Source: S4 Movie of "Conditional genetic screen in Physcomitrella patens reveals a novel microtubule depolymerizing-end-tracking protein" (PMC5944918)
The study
The authors screen the moss Physcomitrella patens for temperature-sensitive mutants with altered growth, map the gene mutated in one of them (CLoG1, for Conditional Loss of Growth), and examine where its previously uncharacterised protein is found in living cells and what it does.

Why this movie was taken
It is a short, highly magnified sequence chosen to follow an individual cortical microtubule in a caulonemal cell (subapical cells were used for this analysis because their cytosolic CLoG1 signal is lower). The plants are a wild-type background line stably expressing CLoG1 fused at its C terminus to mEGFP from a constitutive promoter (green), plus mCherry-alpha-tubulin, which labels microtubules (red); overlap appears yellow to orange. Single panel, laser scanning confocal with a nearly closed pinhole; original pixel size 80.2 nm. Both channels were background subtracted and contrast normalised, and the red one was also sharpened and smoothed. The printed clock runs from 0.0 to 52.0 s over 41 frames, about 1.3 s apart. The bar in the frames reads 1 µm (the caption says 5 µm).

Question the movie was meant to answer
Where is the CLoG1 signal relative to an individual microtubule, and how do the two change over time?

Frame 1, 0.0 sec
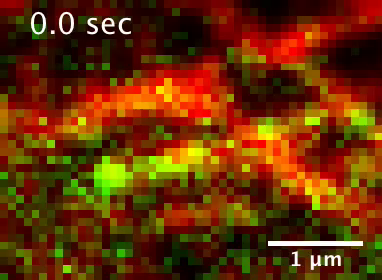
Beneath the plasma membrane of this subapical caulonemal cell lies a sparse array of cortical microtubules, polymers of αβ-tubulin that typically switch between growth and shortening at their ends while their lattices stay anchored near the membrane. Associated proteins can bind along the lattice, ride growing ends or accumulate at shrinking ones, each with different consequences for polymer stability. The movie asks which pattern CLoG1 follows, with mCherry-tubulin reporting the polymer and CLoG1-mEGFP the protein, here expressed constitutively and so perhaps above its native level.

At the start, CLoG1 is spread unevenly over the polymers. It is strongest along a stretch of about 1 µm, ending in a compact, near diffraction-limited spot where tubulin signal is comparatively weak; toward the crossing region, the same track grades into clear overlap with tubulin. The tubulin-rich microtubule or bundle beside it carries less CLoG1 relative to its tubulin, and other filaments bear only scattered patches. CLoG1 therefore does not simply mirror tubulin abundance. The spot could mark a microtubule end, perhaps one growing or shortening, or a CLoG1 cluster just off the lattice. A single frame reveals neither polarity nor dynamics, and the speckled background probably mixes cytosolic CLoG1 with detector noise.

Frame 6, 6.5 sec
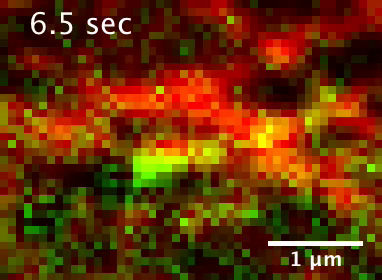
The CLoG1-rich spot appears to mark the end of a microtubule that is now shortening. It moves about 0.4 µm along its own track toward the crossing in 6.5 s, roughly 3 to 4 µm/min, stepping the same way through the interval while staying compact. Neither CLoG1 nor tubulin stays on the stretch it vacates, and the distance to the crossing shrinks, so the polymer is probably losing subunits from this end while CLoG1 stays concentrated there. This weakens the idea of a cluster sitting beside the lattice.

CLoG1 could be carried with the receding end, or could keep exchanging with the cytosol and binding preferentially there; brightness alone cannot separate these. A cluster transported along the lattice, or a sliding microtubule, also remains possible. Polarity is unknown, so this could be a plus end in shrinkage or a depolymerising minus end. The neighbouring tubulin-rich bundle persists without a comparable CLoG1 spot.

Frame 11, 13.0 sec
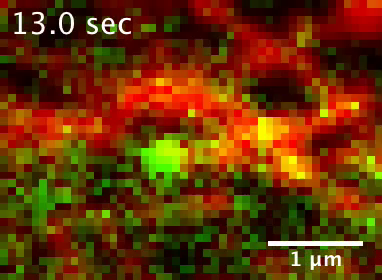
The microtubule end is shortening more slowly, and CLoG1 stays concentrated there. The outer edge of the CLoG1 spot advances about 0.14 µm toward the crossing in 6.5 s, near 1.2 µm/min, against 3 to 4 µm/min before. It creeps least after 9.1 s, but the spot's centre still drifts the same way, so this is a slowdown that approaches a halt and not a clear stop. The earlier retreat was therefore a brief fast episode, not a steady rate.

Slower retreat fits an end meeting an anchor to the membrane or a more stable patch of lattice, or tubulin gain and loss closer to balance. CLoG1 itself might slow subunit loss, but it was equally enriched during the faster retreat, so its presence alone does not set the pace. Its persistence now argues against a marker that binds only while the end is moving fast.

Tubulin between the spot and the crossing fluctuates from frame to frame, yet it stays above the level on the vacated side, which supports a thin polymer still joining them. A detached cluster lagging beside the lattice is less likely, though not excluded. Neighbouring bundles keep their general layout.

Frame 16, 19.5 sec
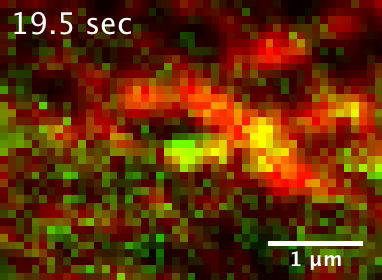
The microtubule end shortens somewhat faster again after its slow spell, and CLoG1 stays concentrated on it. The CLoG1 spot moves 0.2 to 0.3 µm toward the crossing, between 2 and 3 µm/min, while the crossing itself keeps its place. This lies between the first rate and the slow one, so subunit loss continues with a variable pace.

CLoG1 and some tubulin now form a short bridge from the spot toward the crossing, clearest at 14.3 to 15.6 s and still partly present at 19.5 s. That favours a lattice still joining them and makes a stalled, detached cluster less likely. The vacated side again shows no lasting tubulin or CLoG1 track.

If CLoG1 were simply swept up by the receding end, it should accumulate there. The core of the spot is already at the top of the display range, so extra CLoG1 could go unseen. The spot does not grow obviously larger, which leaves exchange with the cytosol or loss along the way possible but untested. Transport along the lattice is still not excluded.

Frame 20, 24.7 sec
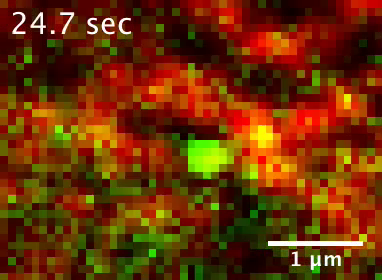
The microtubule end keeps shortening toward the crossing, still capped by CLoG1. It covers about 0.2 µm between 19.5 and 24.7 s, near 2 µm/min, much as in the previous seconds. Any hesitation or spurt within these few frames is too small to separate from the uncertainty in locating the end, so subunit loss here looks close to steady.

The CLoG1 patch changes shape as it moves. Its outer edge advances while the edge facing the crossing hardly shifts, so an elongated signal, spot plus bridge, condenses into one compact spot. This fits an end receding into CLoG1 already on the lattice ahead better than a rigid cluster being transported, although the change is small.

Tubulin joins the spot to the crossing most clearly at 22.1 s and overlaps it at 23.4 s, supporting a polymer still running between them. By 24.7 s that link is faint, perhaps because little lattice remains or because of noise. The crossing bundle persists, so the loss is confined to this microtubule.

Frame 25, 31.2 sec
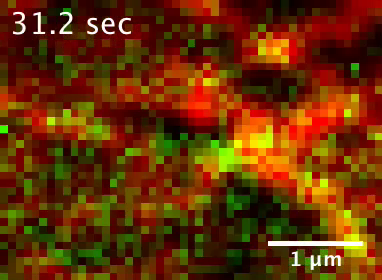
The shortening end has now reached the edge of the crossing bundle, with CLoG1 still on it but in a weaker, smaller patch. The end advances about 0.2 µm, near 2 µm/min, while the crossing stays in place. That matches the preceding seconds, with no hesitation that stands out from the uncertainty in locating the end.

As the gap closes, CLoG1 stretches toward the bundle and overlaps tubulin, most clearly at 28.6 to 29.9 s, which supports a short remnant of polymer joining the two. The compact CLoG1 signal weakens from about 27 s and stays lower in each frame to 31.2 s, so this is more than one noisy frame, while CLoG1 on the neighbouring branch stays bright. CLoG1 is therefore probably being released, or binding fewer sites as the lattice runs out, rather than accumulating on the end.

CLoG1 also marks the crossing, but it did so before the end arrived, so transfer onto the bundle cannot be inferred. With the two this close, diffraction blurs which polymer carries which signal.

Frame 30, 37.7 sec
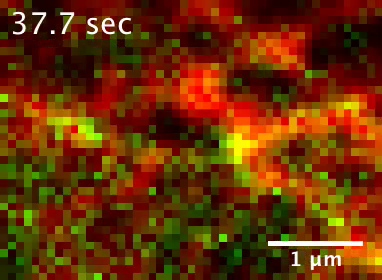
The shortening microtubule creeps into the edge of the crossing bundle, and CLoG1 still marks its end. The CLoG1 spot advances about 0.15 to 0.2 µm over these 6.5 s, 1 to 2 µm/min, and slows toward the end of the interval. By 37.7 s its signal largely overlaps tubulin at the bundle's edge.

The end may be slowing where the bundle supports or crosslinks it. Alternatively, almost no separate polymer remains and the end is now lost against the bundle. Diffraction-limited overlap cannot distinguish these, or show CLoG1 moving onto the bundle.

CLoG1 looks broad and intense at 32.5 s, but CLoG1 signal is brighter across the whole field in that frame. The patch remains clear through 36.4 s, on average weaker than before 26 s, so the cap has probably lost some CLoG1 without dispersing. Its persistence on a slowly moving end again suggests that binding does not require fast retreat. The crossing bundle's tubulin branches remain, with only patchy, fluctuating CLoG1 along them.

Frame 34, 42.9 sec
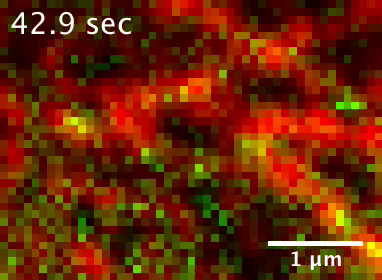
The shortening microtubule end halts at the crossing's edge, then recedes again into the crossing, where it can no longer be told apart from the other polymers. CLoG1 shows no net advance through 40.3 s, when it splits into an outer spot and an inner, tubulin-overlapping patch. By 41.6 s it forms one broad patch 0.1 to 0.2 µm further in, with the outer position vacated. The halt, about 4 s counting from 36.4 s, is the clearest so far, and CLoG1 remained on the end throughout it. This suggests that CLoG1 stays with the end as the last separate lattice is lost, though binding to the crossing polymers would look similar.

CLoG1 is much weaker there at 42.9 s. It might be leaving as its binding sites disappear, but CLoG1 signal is also low across the whole field in that frame, so this single frame does not show release.

The tubulin link to one neighbouring branch, still visible at 40.3 s, gives way to a gap at 41.6 s and is partly back at 42.9 s. That polymer may be shifting slightly in depth, but lasting shortening is not shown.

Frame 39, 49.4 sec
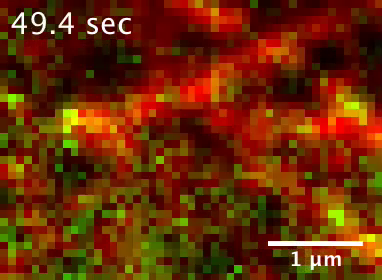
The shortening microtubule end appears to lose its CLoG1 cap at the crossing, as the tubulin there also thins. CLoG1 is concentrated again at the crossing's edge at 44.2 to 45.5 s with little further movement. At 46.8 s it spreads along the branch leading away from the edge, and by 48.1 to 49.4 s no compact patch remains. Tubulin is sparser where that patch sat, and by 49.4 s the adjoining branch is faint too.

CLoG1 stays bright on the other polymers, so bleaching or general focus loss is unlikely. Probably the last lattice depolymerised and CLoG1 dispersed as its binding sites vanished. The end could also have run on along the branch, or tilted locally out of the thin optical section. Two frames cannot settle this.

Tubulin still bridges the gap to the neighbouring branch only intermittently, so that polymer's fate is not resolved here.

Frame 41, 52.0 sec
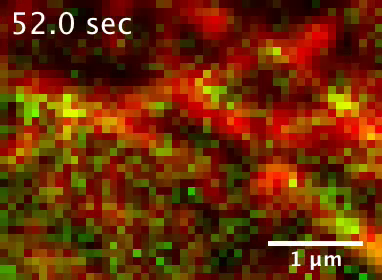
The individual microtubule's history is effectively over, while the surrounding array persists. No compact CLoG1 cap returns along the followed track, whose vacated stretch is not rebuilt, yet CLoG1 stays patchily concentrated on neighbouring polymers. Tubulin on the branch leading away, faint at 49.4 s, is visible again at 50.7 to 52.0 s, so flicker or slight tilt out of focus contributed to its dimming. Tubulin at the former crossing does not recover with it: it is sparsest at 50.7 s and still low at 52.0 s. That lasting loss supports depolymerisation there, though other polymers of the crossing may have gone or moved as well.

Over the whole movie, CLoG1 stayed with the receding end for about 1.5 µm, averaging near 2 µm/min, fastest in the first seconds and with one clear halt at the crossing. In Arabidopsis cotyledon epidermis, cortical minus ends shorten at 1.4 µm/min on average and plus ends at 18.7 µm/min [PMC5443160]. The pace here is close to the minus-end value, so a depolymerising minus end is plausible, though moss rates may differ and polarity was never shown. The movie supports CLoG1 binding lattice and remaining enriched at a shortening end, but not whether it promotes, slows or merely follows subunit loss.

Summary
Cortical microtubules are tubulin polymers held near the plasma membrane, gaining or losing subunits at their ends while associated proteins bind lattice or ends. At 0.0 s CLoG1 lies along one sparse track in this array and is strongest in a compact spot at its outer tip. From 0.0 to about 42 s that tip recedes about 1.5 µm toward a crossing with other microtubules, averaging near 2 µm/min. It is fastest at first (about 4 µm/min, 0–6.5 s), slows to about 1.2 µm/min until 13 s, then proceeds near 2 µm/min. The only clear halt is at the crossing's edge (about 36–40 s). The vacated stretch keeps neither tubulin nor CLoG1, so the polymer is most likely depolymerising from this end. CLoG1 stays on the tip at every pace, with a weaker cap from about 27 s. The tip reaches the edge of the crossing by 31.2 s and merges with it by 41.6 s. The compact CLoG1 patch is last seen at 44–45 s, spreads at 46.8 s and is gone by 48–49 s, and tubulin at the crossing stays low to the end. Neighbouring microtubules persist with patchy CLoG1.

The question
The movie answers this in large part. CLoG1 lies along the followed microtubule and is most concentrated at one end. As that end recedes, CLoG1 moves back with it, clearest between 0.0, 13.0 and 31.2 s. Averaged in step with the moving spot, tubulin is near background outside it and rises across it into the lattice ahead, so the boundary of the polymer retreats with CLoG1. The CLoG1 patch at the crossing stays in place meanwhile, which argues against the array sliding. A transported cluster moving exactly with the end is not strictly excluded. Near the crossing, from about 37 s, overlap hides which polymer carries CLoG1, so its final loss is uncertain. Polarity is not shown, nor whether CLoG1 affects shortening, and this is one event in a line expressing CLoG1 constitutively. The slow pace resembles Arabidopsis cortical minus ends (1.4 µm/min) more than shrinking plus ends (18.7 µm/min) [PMC5443160].

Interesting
1. CLoG1 remains at the tip during slow spells and the halt. It may recognise the structure of a shortening end even when loss is slow, and could help cause slowing. I am fairly sure of the persistence, not of the cause. In another movie of this study (S8), a growing end carries no compact CLoG1 spot, and one forms and follows the same end once it shortens, so CLoG1 does not mark every end. Compare halts and shortening rate in *clog1* mutants at restrictive temperature, with an end marker such as EB1 to assign polarity.

2. Whether CLoG1 builds up as about 1.5 µm of lattice is lost cannot be read here, because the cap is at the top of the display range until about 26 s. After that it weakens, which suggests release or fewer binding sites near the crossing. Confidence is low to moderate. Unsaturated raw data, photobleaching the tip, or single-molecule imaging with purified CLoG1 on dynamic microtubules would test this.

3. By 52.0 s tubulin is sparse at the former crossing, while a tubulin-rich segment remains on the branch leading away, with little CLoG1 at its near edge. Shortening may have continued along that branch without a strong CLoG1 cap, or the polymer may have tilted out of focus. This is a guess. Longer movies in TIRF or as thin z-stacks could tell.

